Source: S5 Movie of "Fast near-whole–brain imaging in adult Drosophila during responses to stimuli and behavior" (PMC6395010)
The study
The authors use light field microscopy to record calcium or voltage signals from nearly the whole brain of head-fixed adult flies, at high speed, while the flies receive stimuli or behave spontaneously with their legs on a ball.

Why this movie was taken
It is one of a set without external stimuli, in which the probe is restricted to particular neuron types. Here the calcium indicator GCaMP6f (brighter when calcium rises) is in cholinergic neurons (Cha-Gal4 driver), which form the majority of excitatory neurons in the fly brain. Left: front camera view of the fly on the ball, under infrared light. Right: simultaneous maximum z projection of brain fluorescence, opened from the back of the head; slow baseline and bleaching were subtracted, so brightness shows change. The z-axis is 55 degrees from the anterior-posterior axis. GCaMP6 was recorded at up to 100 Hz; the exact rate here is not stated, many file frames are repeats, and there is no clock or scale bar.

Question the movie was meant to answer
How, if at all, does activity in cholinergic neurons across the brain relate to what the fly is doing from moment to moment?

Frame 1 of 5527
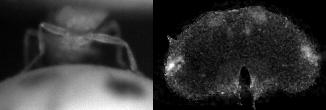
The fly's cholinergic neurons, its main excitatory cells, carry sensory signals inward, pass them between central regions and feed descending pathways that drive leg circuits in the ventral nerve cord. Acetylcholine excites their targets largely through nicotinic receptors, while GABA and glutamate neurons, unlabelled here, restrain the network. When these cells fire, calcium enters through voltage-gated channels and binds GCaMP6f, so the signal reports spiking and synaptic drive, smoothed over a few hundred milliseconds and pooled over many cells. The legs on the ball also send touch and proprioceptive signals back up to the brain, so a match between activity and movement could reflect command, feedback or arousal.

At this moment most of the central brain sits near its baseline, with weak, grainy signal around the dark midline gap, probably the oesophageal opening. The strongest calcium signal lies at both lateral margins, perhaps the optic lobes or their junction with the central brain. Fainter paired patches lie dorsally; because the view is tilted, these are probably also anterior, perhaps antennal lobe or mushroom body lobe neuropil. The fly holds its forelegs bent, and the clearest one reaches the ball, a posture compatible with standing or with a moment within a step. One frame cannot separate these, so the low central activity only suggests a quiet state.

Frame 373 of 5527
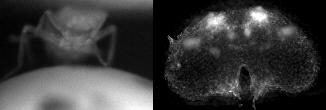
The fly's cholinergic network passes through two activity patterns, the first while the fly moves and the second as it briefly halts. First, calcium rises in a compact midline spot and a handlebar-shaped arch behind it, probably the ellipsoid body and protocerebral bridge. In other work, E-PG neurons link these as a heading circuit whose activity moves as the fly turns (PMC5440168), so movement may be driving them here. Meanwhile the lateral signal fades.

The ball then slows almost to rest. While the legs still hold one stance, a faint paired dorsal signal appears and grows strong, joined by medial, lateral and dimmer ring-shaped pairs, as the arch weakens. The forelegs draw in only after this signal is visible, so feedback from that movement is an unlikely trigger. Such bilateral recruitment suggests shared input. In another recording of the same study, ethanol puffs lit a similar layout of dorsal, lateral and ring-shaped pairs, so these may be stations of the olfactory route, such as the calyces and lateral horns. No odour was given here, so spontaneous or arousal-related drive is also possible.

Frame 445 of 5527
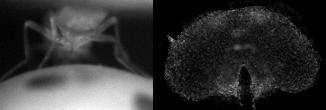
The cholinergic network ends its bilateral burst, and the central complex pattern returns while the fly keeps moving. Calcium first rises slightly further in the paired dorsal patches, then falls steeply and fades more gradually almost to baseline. The medial and lateral pairs drop out sooner, perhaps because their weaker signal reaches the noise first. This joint decline supports shared drive that has been withdrawn, with pumps and exchangers clearing the calcium and the indicator's slow unbinding stretching the tail.

As the burst wanes, the probable protocerebral bridge strengthens into a thin arch with one segment beside the midline brightest, and the midline spot in front of it reappears faintly. Uneven activity fits a heading-like code, but the bright segment shows no clear shift that I could match to turning. The legs change posture and the ball's patches move through both states, so movement alone does not explain the burst. An odour-like input, arousal or a different action could.

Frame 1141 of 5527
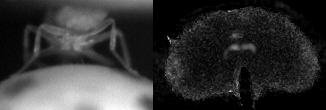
The fly walks, halts and restarts, and its central complex follows that course. While the ball turns mainly one way, the bridge's inner peak slides toward the midline, the outer limb of the same half brightens, the opposite half dims, and the ellipsoid body spot shifts in step. A joint shift like this fits a heading or turning signal carried by linked neurons such as E-PGs. A streak beside the oesophagus and the opposite rim of its opening are active during the same turning. As the ball stops, both central complex signals fade and stay silent, so movement or arousal probably sets their gain, although baseline subtraction could hide steady activity.

Before the ball moves again, a compact one-sided spot flares near the ventrolateral margin, perhaps an optic glomerulus. When the legs step and the ball swings the other way, calcium jumps beside the oesophagus, first on one side, then in an elongated patch on the other. The ellipsoid body and bridge follow, with the inner peak now farther from the midline. In other work, components in the posterior slope respond to turning (PMC10168698), so these patches may carry steering signals. By now the oesophageal signal has gone and the ellipsoid body has weakened, while the arch persists.

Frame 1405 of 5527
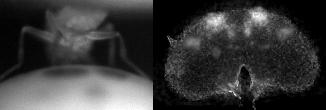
The fly's central complex stays active while the ball stands still, then gives way to a second bilateral burst. The forelegs hold one stance, but blurred rear legs keep moving beneath the body, as in leg rubbing, and calcium persists in the probable ellipsoid body and bridge, with the segment beside the midline brightest. This weakens my suggestion that movement sets the gain, at least for walking: other leg movements, a stored heading or slow indicator decay could sustain the signal. The ball then turns, and the bridge's inner peak edges only slightly toward the midline; the arch dims before the burst begins.

The burst again starts after the ball has slowed almost to a stop, and the forelegs change stance just as the dorsal pair first appears. It rises quickly in the same dorsal, medial and lateral pairs as before, so these regions probably share a recurring drive. The forelegs are now splayed, so a posture change or arousal may be involved, but walking alone does not explain it: the ball turned earlier without a burst. The sharp signal rimming the oesophageal opening may reflect brain motion.

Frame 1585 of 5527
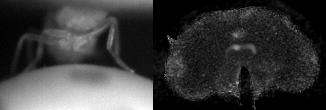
The fly's second bilateral burst collapses and its central complex takes over again. The dorsal, medial and lateral pairs stay active while the legs move and the ball turns, then fall together to near baseline as the ball slows. The bridge segment beside the midline reappears while the burst is still fading, so the two patterns overlap rather than strictly exclude each other.

With the ball nearly still, the probable ellipsoid body and bridge first persist, then the bridge dims. Both strengthen as clear ball movement resumes, which partly restores my idea that movement or arousal sets their gain, although the persistence with a still ball shows walking is not required. As movement resumes, the dorsal pair also brightens weakly and briefly, so some burst drive can return during walking.

The bridge's signal peaks beside the midline on one half and toward the outer end of the other. In other work, E-PG activity forms one bump in the ellipsoid body and a peak on each side of the bridge (PMC5440168), which this resembles. The peaks hold position while the ball moves with little net turning, as a turning or heading signal should.

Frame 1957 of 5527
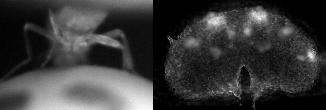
The fly's cholinergic network goes from walking-related activity into a third bilateral episode, made of separate pulses. While the ball turns, at first mostly one way, the ellipsoid body and bridge stay active and the bridge's inner peak slides toward the midline. Calcium beside the oesophagus rises in the same streak and opposite rim that accompanied turning in this direction before, which supports a turning contribution to both regions.

As the ball halts with one foreleg planted to the side, the oesophageal signal falls and a first pulse fills the dorsal pair, with weaker medial and lateral partners, while the bridge still glows. The pulse fades, the bridge dims to a trace on one half, and the central brain grows quiet. The other foreleg is then raised beside the head, and soon after a second, stronger pulse recruits all the pairs. The first pulse came without a lift and the second after one, so no single leg movement triggers both. In other work, brain-wide activity rose during walking but not grooming (PMC10168698), so feedback from grooming alone is unlikely; arousal or spontaneous sensory drive could contribute.

A one-sided lateral spot brightens well before the second pulse, so it probably has a separate, possibly visual, input.

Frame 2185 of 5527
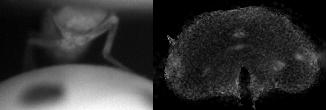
The fly's third bilateral episode continues as repeated pulses before it dies away, and the central complex returns only faintly as the animal walks and turns. The dorsal pair dims without reaching baseline, then brightens twice more together with the medial and lateral pairs, and once more weakly at the end. These re-activations point to repeated drive rather than slow indicator decay, and they continue through several foreleg poses while the ball shifts in small steps.

The ball's patches later drift mainly to one side and also rise, as expected from turning plus forward walking. The bridge and ellipsoid body spot reappear faintly but stay far below their earlier walking level, so movement alone does not restore their gain.

A patch lateral to the oesophageal opening now brightens on one side, with a faint counterpart opposite. Turning began earlier without it, so steering is possible, but visual input is too. The one-sided lateral spot outlasts the burst, supporting a separate input, and the opposite margin flares as the last weak pulse ends.

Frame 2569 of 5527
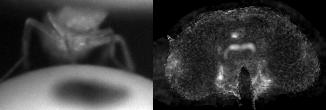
The fly's central complex and the neuropil beside its oesophagus respond differently as it moves, pauses and moves again. At first the ball turns and the legs step, yet the probable ellipsoid body and bridge fade from view, so movement is not sufficient to raise their gain. The one-sided patch fades too, and a compact spot flares briefly near the opposite ventrolateral margin, perhaps another optic glomerulus.

After a brief halt, the ball swings opposite to its previous main direction. Calcium climbs beside the oesophagus at once, in an elongated patch on one side and a broader one on the other, and the ellipsoid body and then the bridge follow.

When the ball next stops, those patches are almost gone, but the bridge persists, somewhat dimmer. One foreleg is splayed sideways and another leg moves beneath the body, yet no dorsal burst follows, so neither stopping nor that pose is enough to trigger one.

As the ball again swings strongly in the new direction, the same two patches light up, favouring a signal for walking combined with turning. The bridge and ellipsoid body brighten, and the bridge's inner peak moves away from the midline, opposite to its shift during earlier turns. That supports a turning or heading contribution.

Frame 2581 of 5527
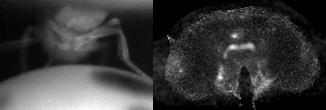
The fly makes a quick turning step while its cholinergic activity hardly changes. The ball's dark patch swings to one side and rises, as expected from turning combined with forward walking. The legs take new positions, with the clearest foreleg now reaching down along the side of the ball.

The probable ellipsoid body and bridge stay bright, and the bridge's inner peak remains on the far side of its usual place, at most a little farther from the midline. The interval is very short, GCaMP6f decays slowly, and the bridge is poorly resolved, so this stability says little about whether it encodes heading.

Calcium beside the oesophageal opening remains high on both sides, with the broader patch slightly dimmer. This is the same pair of patches that rose as the ball began swinging this way, so the signal may combine walking with turn direction rather than simply mark general walking, though the indicator may lag. The dorsal pairs remain near baseline, so a brisk turn does not by itself bring an immediate burst.

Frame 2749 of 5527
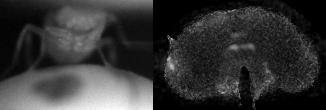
The fly keeps moving, yet two parts of its cholinergic network wind down at different rates. Beside the oesophagus, the elongated and broad patches fall first and become weak while the ball's patches still change position and the legs take new poses. When the ball then turns the other way, a weak signal returns in a different place: the streak on one side and the rim on the other, as in earlier turns of that direction. I tied this region to general walking drive or leg feedback, but turn direction probably selects which part is active.

The probable ellipsoid body and bridge fade more slowly, and by the end the bridge has lost its outer limb on one half and the ellipsoid body is only a trace. The bridge's inner peak wobbles but stays on the far side of its usual place, so it does not simply follow each brief turn. A slowly changing state, such as arousal, may still set the overall gain.

One lateral margin flares late while the dorsal pairs stay quiet, consistent with a separate, perhaps visual, input.

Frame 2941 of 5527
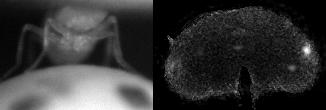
The fly walks to a stop, and its central circuits quieten while one lateral region becomes active. Calcium beside the oesophagus first strengthens in the streak and the opposite rim as the ball keeps turning in their direction, then declines while movement continues and is almost gone once the ball barely changes. The early decline suggests it follows the vigour or turning of the walk rather than movement itself.

During that turning the bridge's inner peak moves quickly toward the midline, and the outer limb of the opposite half becomes visible. This shift again matches the turn direction, as a turning or heading signal should. The bridge then shrinks to one inner segment as the fly settles. This time the legs as well as the ball hold still, and near-silence follows, whereas the bridge persisted in pauses when legs kept moving beneath the body.

One lateral margin brightens before the stop and stays strong, while the opposite margin, active earlier, has faded. A second compact spot then appears medial to it, possibly an optic glomerulus. Their separate onsets suggest distinct, perhaps visual, pathways on that side.

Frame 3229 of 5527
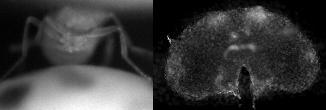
The fly's central cholinergic network stays almost silent while the animal stands, then reactivates in stages once it moves. With legs and ball still, one lateral region remains active: its calcium peak moves along the margin, while the spot medial to it fades and recovers repeatedly. Self-motion is therefore not needed for this activity, which may be visual or spontaneous, and the differing time courses support at least partly separate inputs.

When the legs shift and the ball turns, calcium jumps on both sides of the oesophagus, and the ellipsoid body and an inner bridge segment reappear faintly. By the end the oesophageal signal has dropped although the ball has turned further, favouring a role in movement onset or vigour. The bridge now forms a strong arch, so its drive builds more slowly and fits arousal or a walking state.

The dorsal pair also brightens, unequally, perhaps starting a fourth burst. This time movement came first, so a pause is not required. The lateral margin fades, possibly suppressed by the change in state.

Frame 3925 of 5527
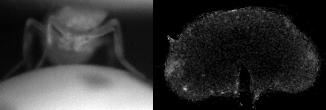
The fly walks through most of this interval, then stops, and its central cholinergic activity shuts down in sequence. The dorsal pair peaks early, with weak medial partners, and soon fades, so this was a brief, partial event rather than a full fourth burst. Calcium then rises in the oesophageal streak and opposite rim and fluctuates there while the ball turns mostly in their direction. This sustained signal corrects my emphasis on movement onset and favours ongoing walking and turning drive or leg feedback.

The ellipsoid body and bridge also stay active, and the bridge's inner peak moves toward the midline during this prolonged one-way turning, with some wavering. As the ball stops, the peak slips partly back. A stored heading should hold its place at rest, so the position probably reflects recent turning at least in part.

Once legs and ball hold still, the oesophageal signal falls to a trace and only a faint bridge remains; with continued rest, that disappears too. The lag may combine a slower walking or arousal state with indicator decay.

One lateral margin flares repeatedly during walking, arguing against my suggestion that walking suppresses it. A compact ventrolateral spot is sharpest at rest, perhaps an optic glomerulus with separate input.

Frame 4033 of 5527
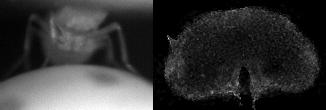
The fly's brain stays quiet through a rest, then cholinergic neuropil beside the oesophagus is the first central region to respond as the animal starts moving. With legs and ball still, the ellipsoid body and bridge remain silent. Only the lateral margin stays clearly active, while the compact ventrolateral spot fades early, so rest alone does not sustain that spot and its input is probably separate.

The oesophageal region shows no clear rise during the stillness. It brightens in the frame in which the legs take a new stance and the ball has barely shifted, strongly on one side and weakly on the other, more than a sharpened rim would explain. In other work, posterior slope activity around the oesophagus begins rising before walking starts, while the component linking bridge and ellipsoid body does not (PMC10168698). This start fits that order, and could reflect preparation to walk or the earliest leg feedback, although the frames cannot say whether calcium or the leg movement came first.

The bridge has not yet returned, consistent with its slower build-up at the earlier restart.

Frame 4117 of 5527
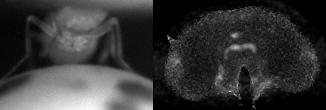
The walking fly re-engages its central brain in the same order as at the earlier restart, so this sequence looks repeatable. As the ball turns and the legs take new stances, calcium first climbs beside the oesophagus, initially more strongly on one side, and stays high. The ellipsoid body spot and the bridge's inner segment emerge faintly, then the arch extends and keeps strengthening. Both regions carry the same indicator, so the lag probably reflects slower drive to the central complex, such as a building walking or arousal state, although weak early signal could hide in the noise.

By the end the oesophageal signal has fallen, more on the side that led, leaving an elongated patch opposite, while the ball is still changing position. Differing step or turn signals could explain this.

The bridge returns with its inner peak farther from the midline than before the rest, and the ellipsoid body spot is displaced the same way, so the pattern was not simply preserved through the silence. It then holds that place as the ball moves, though each large ball step is too coarsely sampled to say which way the fly turns. The dorsal pairs stay quiet, so restarting walking does not by itself trigger a burst.

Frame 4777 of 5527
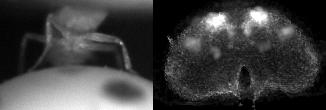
The fly's central complex fades through a long halt, recovers with walking, then gives way to a fourth bilateral burst. When the ball stops, calcium beside the oesophagus falls early, while the probable ellipsoid body and bridge dim slowly and near silence only at the end. The fly is not fully quiet: a foreleg or the proboscis keeps moving in front of the mouth, which may help sustain the central complex. A patch lateral to the oesophagus flares early in the halt and again around the restart. When walking resumes, the bridge recovers in place within a few steps, whereas the oesophageal signal climbs slowly, reversing the earlier order. The dorsal pair brightens weakly once during this walking.

One lateral margin and a spot medial to it flare before the burst and fade by its peak, as expected from separate, perhaps visual, input.

A foreleg is then splayed sideways and the ball makes a last shift. With the ball nearly still, calcium jumps in the familiar dorsal, medial and lateral pairs, and the bridge drops out, perhaps inhibited by unlabelled neurons. The pose precedes this burst, but a similar pose in the pause before frame 2569 brought none, so a shared state such as arousal is likelier than leg feedback alone.

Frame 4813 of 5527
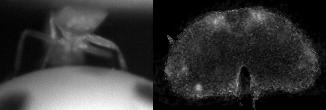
The fly's fourth bilateral burst winds down, and its decline starts before the animal visibly changes posture. Calcium falls in the dorsal, medial and lateral pairs together while the forelegs keep the splayed stance and the ball barely shifts, so holding that pose, with its leg feedback, does not sustain the burst. The shared drive has probably weakened already, with indicator decay stretching the tail. The ball then turns and the legs resettle into a similar splayed stance, by which time only the dorsal pair is still clearly above baseline and the decline continues.

The ellipsoid body and bridge have not returned, unlike in the second burst, when the bridge reappeared before the activity had collapsed. Simple inhibition by the burst, which I suggested, therefore cannot be the whole explanation; the central complex may also need its slower arousal or walking drive to rebuild. Calcium beside the oesophagus stays low despite the movement.

A compact ventrolateral spot emerges on one side around the time of the turn and strengthens as the burst fades. This again suggests separate input, perhaps through a visual optic glomerulus.

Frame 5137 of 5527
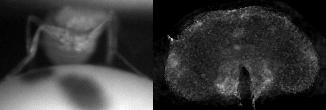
The fly goes from the burst's tail through a second pulse into walking, and its central complex re-engages before the neuropil beside the oesophagus. The dorsal pair falls almost to baseline while the splayed stance is held. As that stance ends and the ball swings, the dorsal pair brightens again with weaker medial and lateral partners, so the burst drive returns rather than just decaying. The ventrolateral spot fades over the same steps. The probable ellipsoid body and bridge then appear together, with little oesophageal signal, as at the previous restart. The two regions therefore probably receive separate drives, and the central complex is not always the slower.

A third, broader dorsal rise occurs while the bridge is active, so a weaker burst drive can coexist with walking and central complex activity. Calcium beside the oesophagus rises in the streak and opposite rim, dips, and recovers as the ball turns further in their usual direction and the forelegs keep stepping. Meanwhile the bridge's inner peak edges toward the midline, as in earlier turns of this direction, and the arch shrinks mainly to that spot. Continued movement therefore does not fix central complex gain, and changing arousal or turning could contribute.

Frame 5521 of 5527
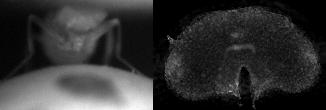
The walking fly pauses, restarts and settles again, and its two movement-related systems peak at different times. During the first turning, calcium is high in the oesophageal streak and opposite rim, and the bridge's inner peak moves toward the midline. The oesophageal signal is lost as the ball comes to rest. The probable ellipsoid body and bridge stay visible at first and then dim as the pause continues, and the inner peak slips back from the midline. A stored heading should not drift in a still fly, so the position probably reflects recent turning, although slow decay of unequal signals could add to this.

When the legs step again, the oesophageal signal jumps, stronger on one side, before the ball has moved far and while the bridge is barely visible. The bridge then forms a strong arch as that signal drops, and keeps it while the ball hardly shifts. Oesophageal activity therefore fits early walking drive or leg feedback, although earlier mismatches show it is not a simple readout. The central complex probably follows recent movement through slower drive, with indicator decay adding to the delay.

The dorsal pairs stay quiet, confirming that stopping and restarting need not trigger a burst.

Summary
The fly's cholinergic neurons excite targets across the brain, and their calcium changes report this drive, pooled over many cells and slowed by GCaMP6f. Four partly independent patterns recurred.

- Central complex: The probable ellipsoid body and protocerebral bridge usually rose and fell together. They were active in many walking periods, persisted through pauses in which legs or mouthparts kept moving (before 1405, 2569, 4777), and fell silent during most long rests (before 1141, 3229, 4033). Their activity peaks shifted together with recent turning.
- Neuropil beside the oesophagus: Calcium rose with leg and ball movement and fell at rest. It rose before the bridge at most restarts (before 1141, 2569, 3229, 4117, 5521) but after it before 4777 and 5137. Different patches tended to accompany opposite turns.
- Paired dorsal, medial and lateral regions: Four main bilateral episodes began around 350, 1380, 1850 and 4760, the third and fourth with repeated pulses. Each began as the ball slowed almost to a stop. Weaker events also occurred during walking.
- Lateral margins and compact ventrolateral spots: These flared one-sidedly during both rest and movement, probably through separate, perhaps visual, inputs.

By 5521 the bridge stayed active while the oesophageal signal had dropped.

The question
The movie answers this partly. Cholinergic activity is related to behaviour, but differently in each region. The neuropil beside the oesophagus tracks movement best: it is low at rest, rises at restarts sometimes before the ball has moved far (4033, before 5521), and continues through sustained walking (before 3925). Other work likewise finds posterior slope activity rising before walking, and bridge–ellipsoid body activity starting with it (PMC10168698). The central complex follows behaviour more loosely, fading during some movement (before 2569) and outlasting walking. The bursts did not map simply onto walking, stopping or one pose, and lateral activity continued in a still fly (before 3229). The movie cannot separate command from leg feedback or arousal, because it has no clock, calibrated ball rotation or manipulation, and the indicator is slow.

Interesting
1. The bridge's inner peak and the ellipsoid body spot slide together, following the ball's recent net turn (1141, 1957, 3925, 5521). Peak position correlated with a fading sum of recent turns (rank correlation about 0.7, against less than 0.4 in nearly all time-shifted controls). The peak slips back at rest, so it may mix turning-rate and heading signals. I am fairly sure of the shift, less of the code, because the ball can turn far between sampled frames. Test: image E-PG and P-EN neurons separately while tracking the ball, with and without a landmark.

2. Bilateral bursts start at brief halts, in a layout like that evoked by ethanol in another recording of the study. The first appeared before the forelegs moved (373); the fourth followed a splayed pose (4777), but a similar pose brought none before 2569. They may be spontaneous activity in the olfactory route, tied to arousal. I am confident they recur, less sure of the anatomy. Test: label projection neurons and Kenyon cells alone, and record with the antennae removed.

3. One lateral margin and a nearby spot stay active, with different time courses, in a motionless fly (before 3229). This could be visual input or spontaneous activity. I am fairly sure it does not require walking, but unsure of its source. Test: repeat in darkness, or silence identified visual projection neurons.

